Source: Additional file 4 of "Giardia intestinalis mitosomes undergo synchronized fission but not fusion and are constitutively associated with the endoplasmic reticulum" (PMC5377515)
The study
The authors follow mitosomes, very reduced mitochondria-related organelles, in the anaerobic protist parasite Giardia intestinalis through its cell cycle and encystation, using live imaging and immunofluorescence of fixed cells.

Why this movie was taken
It is the live recording of a dividing trophozoite (the active, motile stage). The culture expresses the mitosomal protein IscU fused to a Halo tag, was enriched for mitotic cells with albendazole (100 ng/mL, 6 h, then washed out), and was stained with the fluorescent TMR Halo ligand. Single merged panel: grey is differential interference contrast (DIC), showing the cell outline; red is taken to be the TMR signal marking mitosomes (the colour is not stated for the movie). Two companion movies show the fluorescence and DIC separately. Live imaging was done on a spinning-disc confocal microscope; whether these frames are Z-projections is not stated. Frame interval and scale are not given, and no clock or scale bar is visible.

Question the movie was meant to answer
What, if anything, happens to the number, shape and position of the labelled mitosomes while a live cell goes through division?

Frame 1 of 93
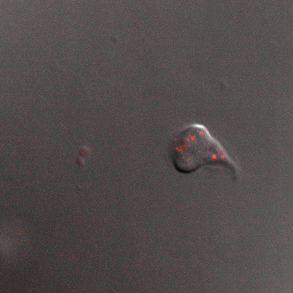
The cell is a Giardia trophozoite, a flagellated gut parasite with two nuclei, four pairs of flagella and a ventral disc for attachment. Its mitosomes are double-membraned remnants of mitochondria that have lost their genome and respiration; their known role is iron-sulfur cluster assembly, with IscU as the scaffold protein. Halo-tagged IscU, bound by the TMR ligand, therefore marks their matrix. In interphase cells studied elsewhere, some mitosomes sit between the nuclei near the basal bodies, and others are scattered through the cytoplasm. Because mitosomes cannot be made from a genome of their own, each daughter presumably has to inherit some, and the movie asks whether they multiply, change shape or move as the cell divides.

Here the trophozoite is still one undivided body, broad and rounded at what is probably its anterior end and tapering to a tail at the other, with no clear cleavage furrow. Roughly a dozen or more mitosome spots are resolved, many grouped in the broad part and two bright ones near the base of the tail. Most are compact, but those in the group blur together, so an exact count is unsafe. The nuclei are not labelled, so whether mitosis has begun cannot be judged; albendazole, which targets microtubules, only enriched for mitotic cells.

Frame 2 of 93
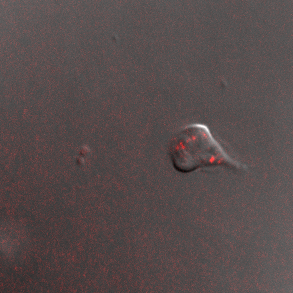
The trophozoite is flexing its tail without advancing into cleavage. The tail, hooked at its tip before, now extends straighter and farther out, while the rounded part of the body stays almost in place. In Giardia the caudal flagella's axonemes run inside the cell through this region with associated microtubules, and caudal bending is known from interphase cells. That machinery is probably acting here, though the flagella are not resolved.

The mitosomes keep their overall layout, with a group in the broad part and a bright pair at the tail base. That pair shifts slightly together, which fits being carried by the flexing cell better than independent transport. The brighter one looks more elongated, but tilt, motion or an overlapping neighbour could explain that, so it is not evidence of fission. Several faint spots are harder to pick out, and background noise is higher, so neither number nor IscU content can be said to have changed.

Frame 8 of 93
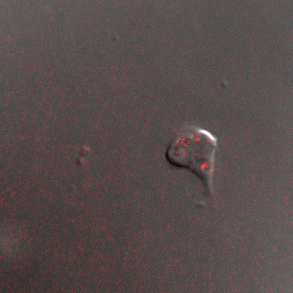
The trophozoite is turning in place, with its tail swinging farther than the body, and still shows no clear cleavage furrow. The rounded lobe, opposite corner and both mitosome groups rotate the same way by roughly 30 degrees, while the tail tip sweeps through about 50. Nearby particles stay still, so the cell itself is moving. Flagellar beating probably supplies the torque, and the extra swing suggests caudal bending. A faint structure near the tail tip may be a flagellum. The body's lack of travel could mean partial attachment, but disc contact is not visible.

The mitosomes largely keep their places relative to one another, so most of their displacement is passive carriage by the cell. The brighter tail-base spot briefly looks two-lobed, then becomes a single slanted streak. Close neighbours seen from changing angles explain this at least as well as fission. The anterior group looks smeared or ring-like after the last, larger turn, probably because of motion or tilt during imaging, so no change in number or shape is established.

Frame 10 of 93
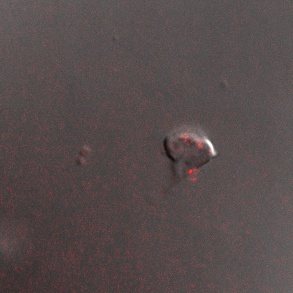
The trophozoite swings its tail across its axis and tilts, still as a single body with no convincing cleavage furrow. Most of this happens in one abrupt step: the body turns by roughly 30 degrees while the tail sweeps farther and fades, probably out of focus. The rounded lobe merges into a dome with a paler rim. That rim could be the edge of the ventral disc or its flange seen obliquely, but motion blur is also possible. An abrupt swing fits flagellar beating plus caudal flexion better than the slower reshaping expected of cytokinesis.

The tail-base mitosomes turn with the body and stay neighbours. They now seem to lie at or beyond the cell edge, probably because fluorescence and DIC were captured at slightly different moments in a moving cell, not because mitosomes left it. The brighter one shows a side extension, but fission cannot be told from overlap. The anterior ring has become irregular spots, which weakens any reading of it as a real structure.

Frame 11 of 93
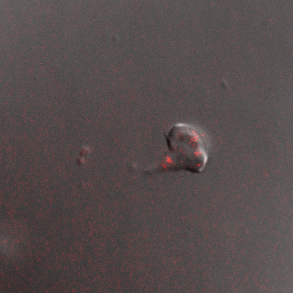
The trophozoite keeps turning in place, by about 45 degrees in the same direction as the tail's last swing, and its tail comes back into view as a long, thin extension. This supports the earlier reading that the tail had tilted out of focus rather than shortened, and reversible flexion driven by flagella remains the best explanation. The pale rim has rotated with the anterior side and now shows faint concentric lines, which favours a cell structure such as the disc margin or flange over pure blur. A shallow dip separates the rounded lobe from the opposite corner, but one tilted view does not make it a cleavage furrow.

The mitosomes turn with the body, and the two main groups stay about the same distance apart, so passive carriage still suffices. The tail-base pair again overlaps the tail root, as expected if its earlier offset came from capture timing. The brighter member has lost its side extension, which weakens fission. The anterior group resolves into more distinct spots, probably through better focus rather than multiplication.

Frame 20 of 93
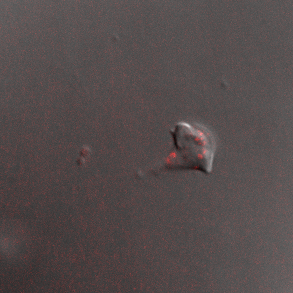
The trophozoite has stopped making large turns and now rocks nearly in place, still as one body. Its tail repeatedly fades and returns, as expected if caudal flexion and flagellar beating continue while the body tilts. The corner opposite the rounded lobe has become more pointed, with its sharpness varying. Flagella or their associated microtubules may be pushing out the membrane there, but a tilted view is also possible, and a developing daughter end cannot be inferred. The shallow dip between lobe and corner comes and goes without deepening, which weakens a cleavage-furrow reading. The pale outer rim stays with the same side, favouring a disc margin or flange.

The mitosomes keep their neighbourhoods: a cluster beneath that rim, a few spots nearer the pointed corner, and the tail-base group. The tail-base spots alternately merge, separate and look curved, so their current hooked outline probably reflects close neighbours and focus. No lasting fission, multiplication or redistribution is established.

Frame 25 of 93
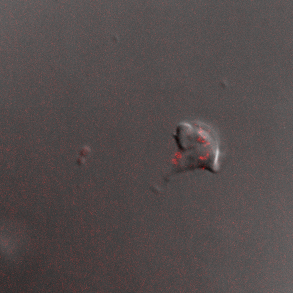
The trophozoite is still rocking in place as one body, shifting slightly sideways and back, while its tail ends up swung modestly toward the pointed corner. That corner blunts, sharpens and blunts again, so the cell is probably being flexed and tilted by its flagella and their associated microtubules rather than growing a new daughter end. The indentation between rounded lobe and tail base stays open without clearly advancing, so cleavage remains unproven. A small spur persists on the lobe and may be a flagellum leaving the cell.

The mitosomes keep the same three neighbourhoods. The tail-base group again looks like two clumps, and spots near the corner now join into a curved streak, but such groupings have been reversible, so neither fission nor fusion follows. The tail-base mitosomes remain offset from the visible edge even during small movements, so my capture-timing explanation is probably incomplete: they may lie in cytoplasm poorly focused in DIC.

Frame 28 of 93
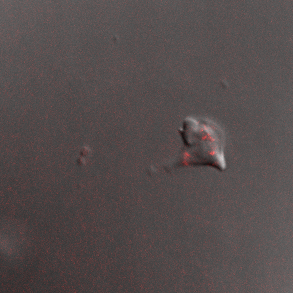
The trophozoite is still flexing as one body. Its tail swings back by about 30 degrees, away from the pointed corner and toward the rounded lobe's side, reversing its last modest swing. The corner blunts and then juts out sharply in the last step. Such reversible bending fits flagella and their associated microtubules working against the cell cortex, although tilt could exaggerate the point. The lobe's inner edge briefly curls farther across the body and then relaxes, so the indentation has not advanced as a cleavage furrow should.

The mitosomes keep their three neighbourhoods. The tail-base group moves with the body and now overlaps the visible tail root, supporting the idea that it lies in cytoplasm that had been poorly focused in DIC. The curved streak near the corner has become one compact bright spot after fading in between. Focus or overlap probably explains this, so it is evidence of neither fusion nor loss.

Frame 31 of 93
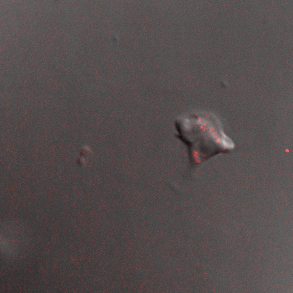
The trophozoite turns again as one body. After barely moving at first, the lobe and tail both rotate by roughly 20-30 degrees, while the pointed corner swings farther and blunts into a stubby projection. This extra movement suggests local flexing, probably by flagella or their microtubules, with tilt contributing. The recess between the lobe and tail base opens into a wider angle instead of cutting inward, which again argues against an advancing cleavage furrow.

The mitosomes between the anterior cluster and corner now appear as a broken row of spots. Some mitosomes associate with flagellar axonemes in interphase cells studied elsewhere, but no axoneme is resolved here, and better focus could reveal existing organelles without division or transport. The tail-base group separates into two clumps, then closes up inside the tail root. During the turn, it and a corner spot trail the cell edge, so capture timing probably does contribute to their offset. The isolated bright spot outside the cell appears abruptly with no path from it, so it is no evidence of an expelled mitosome.

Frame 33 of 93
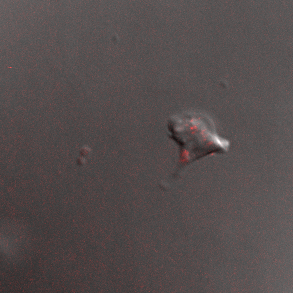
The trophozoite shifts sideways toward the rounded lobe's side as one body, after flexing its pointed corner almost in place. The corner first narrows to a sharp ridge, then blunts again within one step as the whole cell moves. That quick reversal again fits flagella or their microtubules bending the cortex, with tilt contributing, and not cytokinesis. The recess between lobe and tail base does not deepen. A faint curved structure beyond the tail root travels with the cell while nearby debris stays put, so it is probably the tail tip or caudal flagella, mostly out of focus. The pale arc on the anterior side also moves with the body, again favouring a disc margin or flange.

The mitosomes are carried along, keeping their spacing between the anterior cluster and tail base. The row toward the corner dims in places and the tail-base clumps blur into one patch, probably from focus or motion, so neither fusion nor loss follows. The bright spot outside the cell vanished at once, confirming that it was no expelled mitosome worth tracking.

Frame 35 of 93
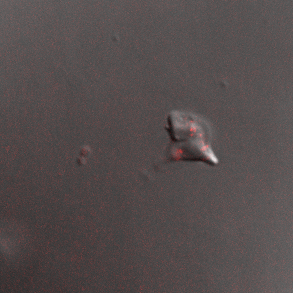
The trophozoite turns by roughly 20 degrees as one body, with its tail root, pointed corner and rounded lobe all rotating the same way. The faint tail structure keeps its angle to the corner, which strengthens the reading that it is the tail tip or caudal flagella. The corner's blunt end narrows to a point early in the turn and stays sharp, probably through flagellar bending plus tilt. In the last step the lobe's inner edge reaches farther across the body, making a sharper notch above the tail base. This could be an early furrow, but a similar inward curl relaxed before, so a lobe or flange folding over the body is at least as likely; only persistence and deepening would favour cleavage.

The mitosomes turn with the cell, and the main groups keep roughly their spacing. The tail-base patch resolves into several spots again, while those near the corner look clumped. Both fit changing focus and viewing angle, so neither multiplication nor clustering is established.

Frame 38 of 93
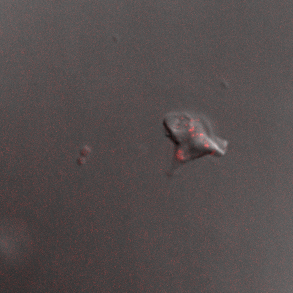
The trophozoite swings back by about 15-20 degrees as one body, undoing most of its previous turn, and the sharp notch above the tail base relaxes into an open slope. A contracting furrow should hold or deepen, so this favours the lobe or its flange having folded over the body. The pointed corner flares into a ridge with a thin flap, closes to a narrow tip, then forks again. This is probably a flexible membrane fold or flange worked by nearby flagella, with tilt contributing. A developing daughter tail could also flex, but the reversals do not show one growing. The tail reappears as a thin process joined to its root, supporting the earlier reading of the faint structure as the tail or caudal flagella.

The mitosomes near the corner separate into distinct spots, forming a broken row with the anterior cluster, while the tail-base group stays clumped. The same row has appeared and blurred before, so a better viewing angle explains it without fission or transport.

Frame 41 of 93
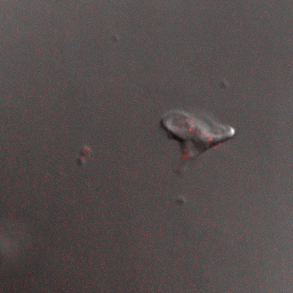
The trophozoite turns roughly 15-20 degrees more as one body while its pointed corner opens and closes again: the forked end shuts to a blunt tip, curls open, then closes to a sharp point as the corner swings up. This repeated cycle strengthens the reading of a flexible flange or membrane fold worked by nearby flagella, with tilt contributing. The rounded lobe flattens into a narrow oval in line with the corner, leaving the tail root beneath like a stalk. Rolling toward a side view probably explains this better than elongation for division, and the sharper angle beside the tail root is not yet a furrow.

The mitosomes keep their order from the anterior cluster toward the corner. The tail-base group dims and thins only in the last step, which fits focus loss better than dispersal. A streak just outside the cell's lower edge near the corner probably reflects capture timing during that swing, not a released mitosome.

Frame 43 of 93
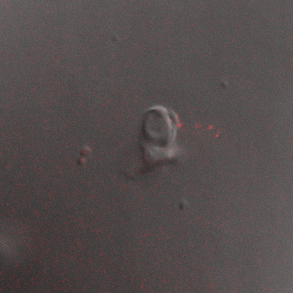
The trophozoite rolls abruptly onto a new face, still as one body. It first tilts only slightly, then in a single step shifts toward the rounded lobe's side and foreshortens, while its tail swings that way too. Such speed fits flagellar beating and loose attachment, not cytokinesis. Just before the roll, two oval profiles lie side by side, one in the lobe and one toward the pointed corner. Afterward one oval faces us with thinner arcs nested behind it. These could be two halves of a dividing cell seen nearly end-on, so my flange reading of the corner is less secure, but folds of the disc margin or flange remain possible.

The mitosomes seem left outside in a row, yet most lie near where they were before the roll. Fluorescence was probably captured before the DIC outline, so none were released. The tail-base group has faded from view, which fits tilt out of focus better than loss.

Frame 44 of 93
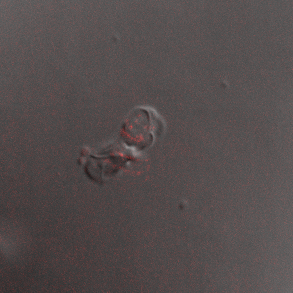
The trophozoite now appears as two rounded bodies joined by a narrow waist, the first convincing sign of cytokinesis. Each has curved internal edges that could belong to a new daughter disc or membrane folds; in Giardia studied elsewhere, the parental disc is taken apart and the flange resorbed as cytokinesis proceeds, and daughters swimming in opposite directions drive a fast furrow (PMC9089883). The change comes in a single step, so furrow progress is not seen. The halves were probably already partly divided and stacked end-on: no other cell was in view, and the total IscU signal does not rise as the second body appears, so a second labelled cell swimming in is unlikely. My flange-only reading of the lobe and corner now looks doubtful: they were probably the two daughters.

Both bodies carry labelled mitosomes, but these are drawn out into parallel curved trails, some reaching beyond the outline, probably because the pair swung round while fluorescence was being collected. The bands and arcs are therefore movement, not elongated or aligned mitosomes, and neither shape nor number can be read here. Signal in both halves supports inheritance by both daughters, not multiplication.

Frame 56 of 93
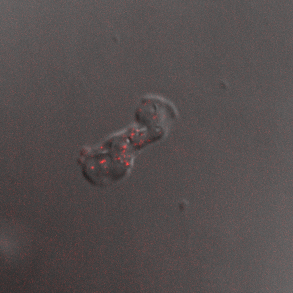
The two presumed daughters stay joined but move apart, which supports cytokinesis over a chance encounter. One stays anchored beside the debris and broadens, while the other moves away, quickly at first and much more slowly in the last few frames, its curved leading rim outward. Flagella of the outer daughter probably pull against its attached sister; elsewhere, daughters swim in opposite directions (PMC9089883), and with impaired flagella they stay connected by their posterior ends (PMC3150270). A long crease along the anchored daughter and into the bridge shortens to a stub near the debris, so a membrane fold there is probably being taken up. The connection is a broad bridge, so the narrow waist I described was probably partly a viewing-angle effect, and abscission is not seen.

The mitosomes are sharp again now that turning has stopped. In the anchored daughter, a compact spot and a brighter streak, roughly twice as long, keep their places. Mitosomes measured elsewhere are only 50-200 nm (PMC8422661), so the streak is probably a row of several, perhaps the central array, rather than one long organelle. A dense patch beside the bridge swings across it and spreads into separate spots. In the outer daughter, mitosomes on the bridge side stop following the head and end up grouped opposite that patch. Cytoplasmic stretching could redistribute both groups; focus also changes, so neither active transport nor multiplication is shown.

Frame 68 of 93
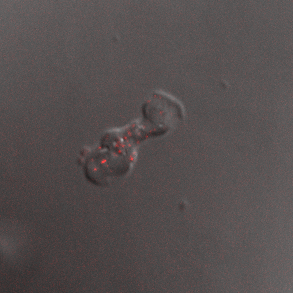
The presumed daughters are still joined, but separation has slowed: the outer one edges farther away while its sister stays beside the debris. The anchored daughter's side of the bridge rounds into a shoulder, mostly about halfway through, and a shallow notch now sets it off from the rest of the bridge. Traction from the outer daughter's flagella could thin the bridge this way, but twisting could also shape the notch. What holds the sister is unclear, because in other work the parental disc is dismantled at this stage and the daughters' discs are still forming (PMC9089883). Abscission is not seen.

The compact spot and the longer streak in the anchored daughter stay in place, and the streak does not break up, so they are probably tethered or sit in cytoplasm the pull does not reach. Near the bridge, the anchored daughter's column bunches beside the shoulder, leaving a bright spot at the cell's edge. The brightest mitosome of the outer group shifts toward the anchored daughter, and a refractile granule beside it drifts the same way by about the same distance, so flowing cytoplasm probably carries both. That mitosome finally parts from a dimmer neighbour already resolved a few frames earlier, which is not fission. The two groups now nearly meet, and multiplication is not shown.

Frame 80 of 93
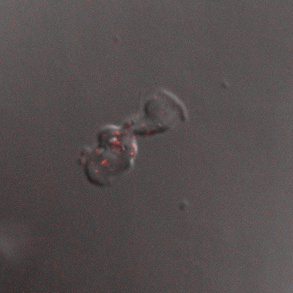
The presumed daughters are narrowing the bridge between them, which supports late cytokinesis, though they have not separated. The outer daughter hardly moves, while the anchored daughter's shoulder gradually rounds into a dome and the shallow notch beside it deepens into a neck. Unlike the earlier reversible folds, this narrowing persists and progresses. With so little traction movement, membrane tension rounding the cytoplasm on either side may contribute more than pulling. A thin line now visible beside the outer daughter may be a flagellum.

The brightest mitosome of the outer bridge group can be followed into the anchored daughter's dome, and the refractile granule keeps moving inward with it. A mitosome that lay on the outer side of the bridge has therefore probably passed to the anchored daughter, carried by cytoplasm retracting from the neck. Most bridge mitosomes now lie in that dome or in a short row along its opposite edge, while a few dim ones remain in the outer daughter's tapering end. A small knob at the neck still carries some signal, so its inheritance is unsettled. The outer daughter shows fewer mitosomes, but focus prevents a fair count. Away from the bridge, the long streak looks slightly kinked but stays unbroken, so fission is still not shown.

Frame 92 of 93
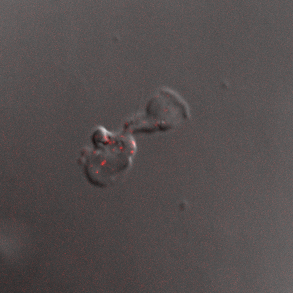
The presumed daughters are still joined and separation has nearly stalled. Early on, the anchored daughter's broad dome quickly contracts into a narrow knob leaning away from the neck; over the same few frames the outer daughter takes a small step outward and the neck seems to narrow a little more. All three then almost hold, without abscission. Dome and outer daughter moving apart together fits a bridge under tension that partly gives, with elastic recoil of the dome, though flagella or their microtubules bending the cortex could also reshape it.

As the dome reshapes, its mitosome column becomes a short row at the knob's base and the refractile granule moves with it, which again fits passive carriage by cytoplasm. Mitosomes along the opposite edge barely move. The streak and its compact neighbour turn together by about 10 degrees while keeping their spacing, as one piece of cytoplasm would, and the streak stays unbroken. The outer daughter keeps a few faint mitosomes in its head and along the bridge, with weak signal still at the neck. Both daughters therefore probably inherit some, apparently unequally, although focus and bleaching prevent a fair count. Neither fission nor multiplication has been demonstrated in this recording.

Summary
Giardia mitosomes lack a genome, so each daughter presumably must inherit some; Halo-tagged IscU marks their matrix here. No frame interval is given, so times are frame numbers. In frames 1-43 the trophozoite turns, rocks and flexes back and forth, probably by flagellar beating, and its mitosomes mostly keep their neighbourhoods as the body carries them. What I first read as one cell's lobe and flange were probably two daughters already partly divided. After an abrupt roll at frame 43, two bodies joined by a bridge appear at frame 44, with no rise in total IscU signal. One then stays anchored while the other moves away, fast until about frame 52 and then slowly, probably pulling with its flagella. The bridge thins into a neck by frame 80. In frames 80-86 the anchored daughter's dome contracts into a knob as the outer daughter steps out slightly; the pair then stalls, still joined at frame 92. Mitosomes near the bridge spread, bunch and are drawn mainly toward the anchored daughter, apparently with flowing cytoplasm, while others there hold their places.

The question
The movie answers partly. Position is the clearest result: mitosomes move mainly with the cell before frame 43, and those near the bridge redistribute during separation (frames 45-92). A bright mitosome from the outer side of the bridge can be followed into the anchored daughter (frames 56-80). Labelled mitosomes are visible in both presumed daughters, which supports inheritance by both. Shape shows no established change: the trails at frame 44 are movement, earlier two-lobed or ring-like forms were reversible, and the streak seen from frame 45 never breaks up. That streak is probably several mitosomes in a row, so it says little about fission of one. Number shows no increase: roughly 18-26 spots are resolved in frames 45-92, with slightly fewer at the end. Focus, overlap and bleaching prevent fair counts, and other work places fission in mitosis (PMC8422661), probably before this recording. Mitosis itself, furrow onset and abscission are not visible.

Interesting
1. The anchored daughter's streak and compact spot keep their spacing and turn together by about 30 degrees over frames 45-92, while mitosomes near the bridge rearrange. The streak could be the central array, which elsewhere is tied to the caudal axonemes by a microtubule fibre (PMC8422661); or both may simply lie outside the flow. Confidence is moderate for the difference, low for tethering. Tracking in 3D with labelled axonemes would separate the two.

2. A mitosome and a DIC-visible granule travel together from the bridge into the anchored daughter, and the outer daughter shows fewer and fainter mitosomes at frame 92. Late cytoplasmic flow may therefore help decide each daughter's share. Confidence is moderate for the shared movement, low for unequal inheritance, because focus differs. Full Z-stacks through abscission, with counts in many pairs including cultures without albendazole, would test it.

3. One daughter stays anchored while the other moves away, and the bridge stalls after narrowing. Stalling could mean insufficient pull or a normal late bridge, which can last tens of minutes elsewhere. Imaging itself could also be responsible: fluorescence filming sometimes stalls Giardia cytokinesis, probably by oxidative stress (PMC9089883). Confidence is moderate for the asymmetry, low for the cause. DIC-only filming, and imaging of discs and flagella while blocking attachment or beating, would test it.

